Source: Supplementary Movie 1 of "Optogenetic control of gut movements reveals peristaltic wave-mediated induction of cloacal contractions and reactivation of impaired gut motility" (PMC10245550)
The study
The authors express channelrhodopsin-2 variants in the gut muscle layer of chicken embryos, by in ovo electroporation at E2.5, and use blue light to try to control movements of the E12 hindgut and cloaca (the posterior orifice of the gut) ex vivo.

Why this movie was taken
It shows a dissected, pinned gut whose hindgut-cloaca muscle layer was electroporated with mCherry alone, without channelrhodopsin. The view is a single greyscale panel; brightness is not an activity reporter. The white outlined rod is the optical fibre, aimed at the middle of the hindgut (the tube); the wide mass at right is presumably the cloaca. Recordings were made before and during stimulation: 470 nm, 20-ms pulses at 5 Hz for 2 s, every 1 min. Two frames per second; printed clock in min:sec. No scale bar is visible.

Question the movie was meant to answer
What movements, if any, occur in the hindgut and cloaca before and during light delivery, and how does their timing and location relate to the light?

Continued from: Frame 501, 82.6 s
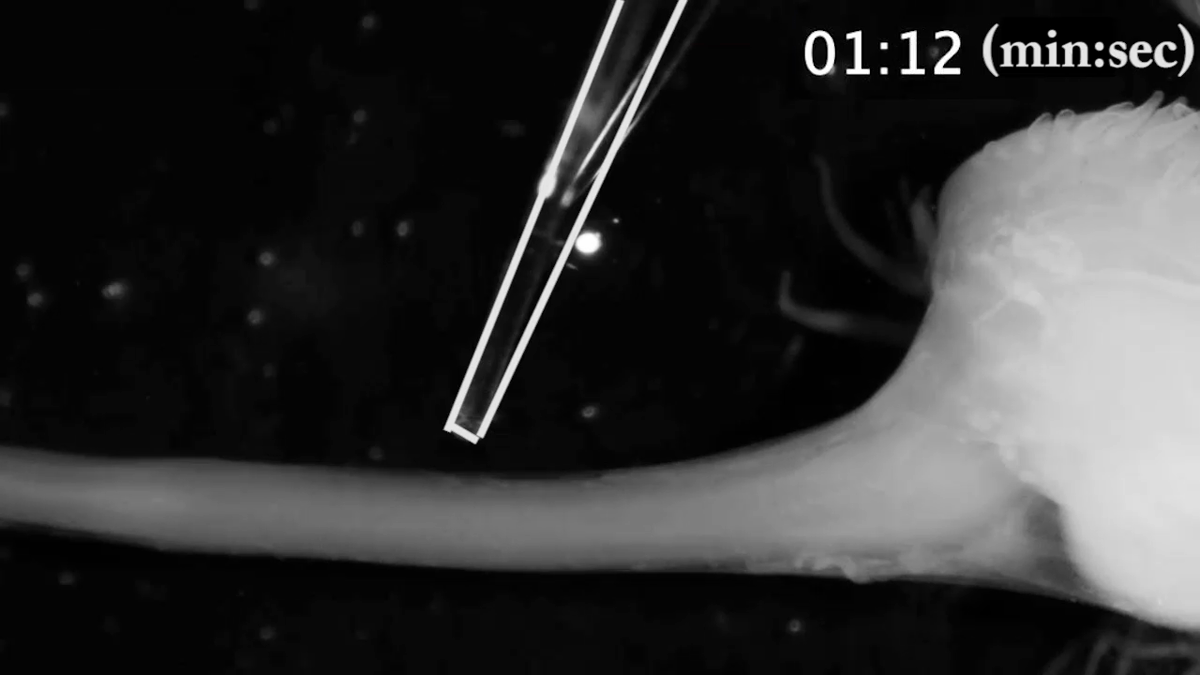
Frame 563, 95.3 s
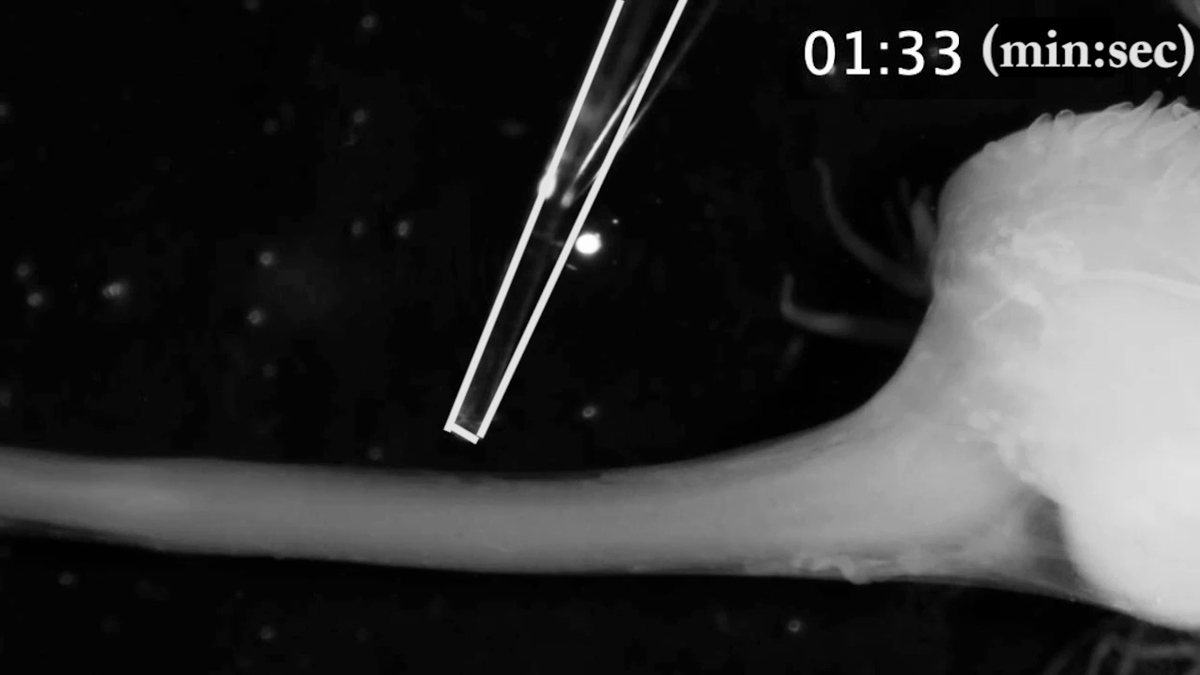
The hindgut stays at rest for about 21 s after the second light train, so the delayed contraction I wanted to exclude does not appear. From clock 01:12 to 01:33 the muscle beneath the fibre forms no constriction, the flare keeps its width, and neither the junction nor its filaments are tugged, so the cloaca has not contracted either. The wall shows no twitch at two frames per second, and a wave like the earlier ones would have crossed the whole view in this time.

Without channelrhodopsin, the light probably leaves the muscle too weakly depolarised to raise calcium and shorten visibly. Lingering refractoriness from the second bout may contribute, though it becomes less persuasive as the rest lengthens.

My guess of a wave near 01:24 was wrong: the pacemaking is less regular than a fixed 36-s cycle. The oral end slims by a few per cent, but only back to the calibre it had at the start of this recording, so this is the last of its recovery and not a new onset.

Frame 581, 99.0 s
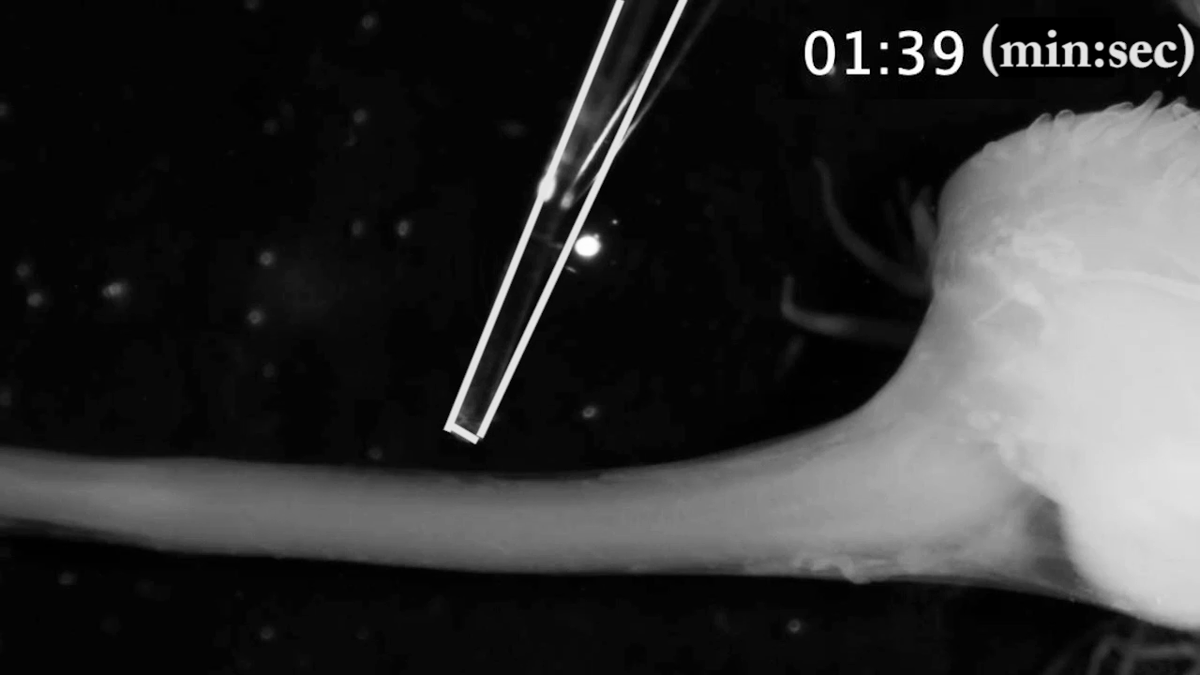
The hindgut remains quiet through clock 01:39, now 27 s after the second light train ended. The muscle beneath the fibre forms no constriction, the flare keeps its width, and the filaments beside the junction stay still, so there is neither a wave nor a cloacal contraction. The oral end keeps its resting calibre and no step develops or moves toward the fibre.

About 51 s have passed since the 00:48 onset, longer than the roughly 36 s between this recording's two waves. This supports irregular pacemaking, probably because excitation oral to this view is not reaching the threshold for a coordinated wave. Such gaps are not unusual: E12 guts in other work averaged only about five cloacal contractions in 10 min (PMC8874353). Refractoriness from the second bout is now a weaker explanation, since that wave arose after a shorter rest. Suppression by light cannot be excluded from one quiet interval, but nothing here requires it. The next train is expected near 02:10.

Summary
The hindgut is a muscular tube in which circular muscle narrows the lumen and longitudinal muscle shortens the wall, probably driven by calcium rises passing between coupled cells. Times are printed clock. In the "Pre-Photo" recording it rested until about 00:13, then a wave ran toward the cloaca, passing the fibre at about 00:17 and reaching the flare by 00:20. At 00:20–00:21 the cloaca contracted sharply and tugged the whole tube, while the oral segment swelled. The hindgut recovered largely by 00:42, the cloaca more slowly.

In the "Photo" recording, marked light trains came at 00:10–00:12 and 01:10–01:12. A wave entered at the oral end late in 00:09, just before the first bar, passed the fibre at 00:17–00:19 and narrowed the flare by 00:22; the cloaca contracted at 00:23–00:25. A second wave began near 00:48 with no light and followed the same route, with a cloacal contraction at 00:59–01:01. No wave followed the second train through 01:39. Each cloacal contraction shifted the whole tube almost at once, with little narrowing beneath the fibre.

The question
The movie answers this largely for movement and partly for light. The mCherry-only hindgut makes intermittent, anally directed waves with and without light, and each of the three waves is followed, a second or two after it reaches the flare, by what is best read as a cloacal contraction. No contraction started at the fibre. The first train overlapped a wave (45.4–52.0 s in the movie), but that wave's oral end was moving about half a second before the bar. A matching wave arose 36 s after that train ended (74.0 s), and the second train met a gut that stayed still (81.0–99.0 s). Spontaneous motility therefore fits best. Two trains in one gut cannot exclude a weak influence, and the dose reaching the muscle is unknown. This movie alone cannot show that light can control movement; in the companion ChR2(D156C) recording the tube deforms beside the fibre within about 3 s of the start of each of three trains, which is what this gut does not do.

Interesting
1. Both waves in the second recording entered from the oral side and took about 10 s to cross, but no third wave came within 50 s of the second onset. A pacemaker oral to this view may fire irregularly, or some waves may die before arriving. The direction is clear; the source is a guess. Longer calcium imaging of more gut, or cutting the tube oral to this view, would test it.

2. The first-recording wave took the same route but crossed faster, swelled the oral segment, made the tube sag more, and was followed by a cloacal displacement more than twice as large. Stronger waves may evoke stronger cloacal contraction, or filling and pinning may have differed. Confidence is low, with one such bout. Repeated recordings at controlled luminal volume would help.

3. The cloaca contracted only after a wave arrived. In other E12 guts, cutting the cloaca from the hindgut stops its acute contractions (PMC8874353), so the wave probably triggers them. I am confident of the order here, less so of the trigger, which could be muscle conduction, enteric neurons or stretch. Tetrodotoxin, or distending the cloacal end without a wave, would separate these.

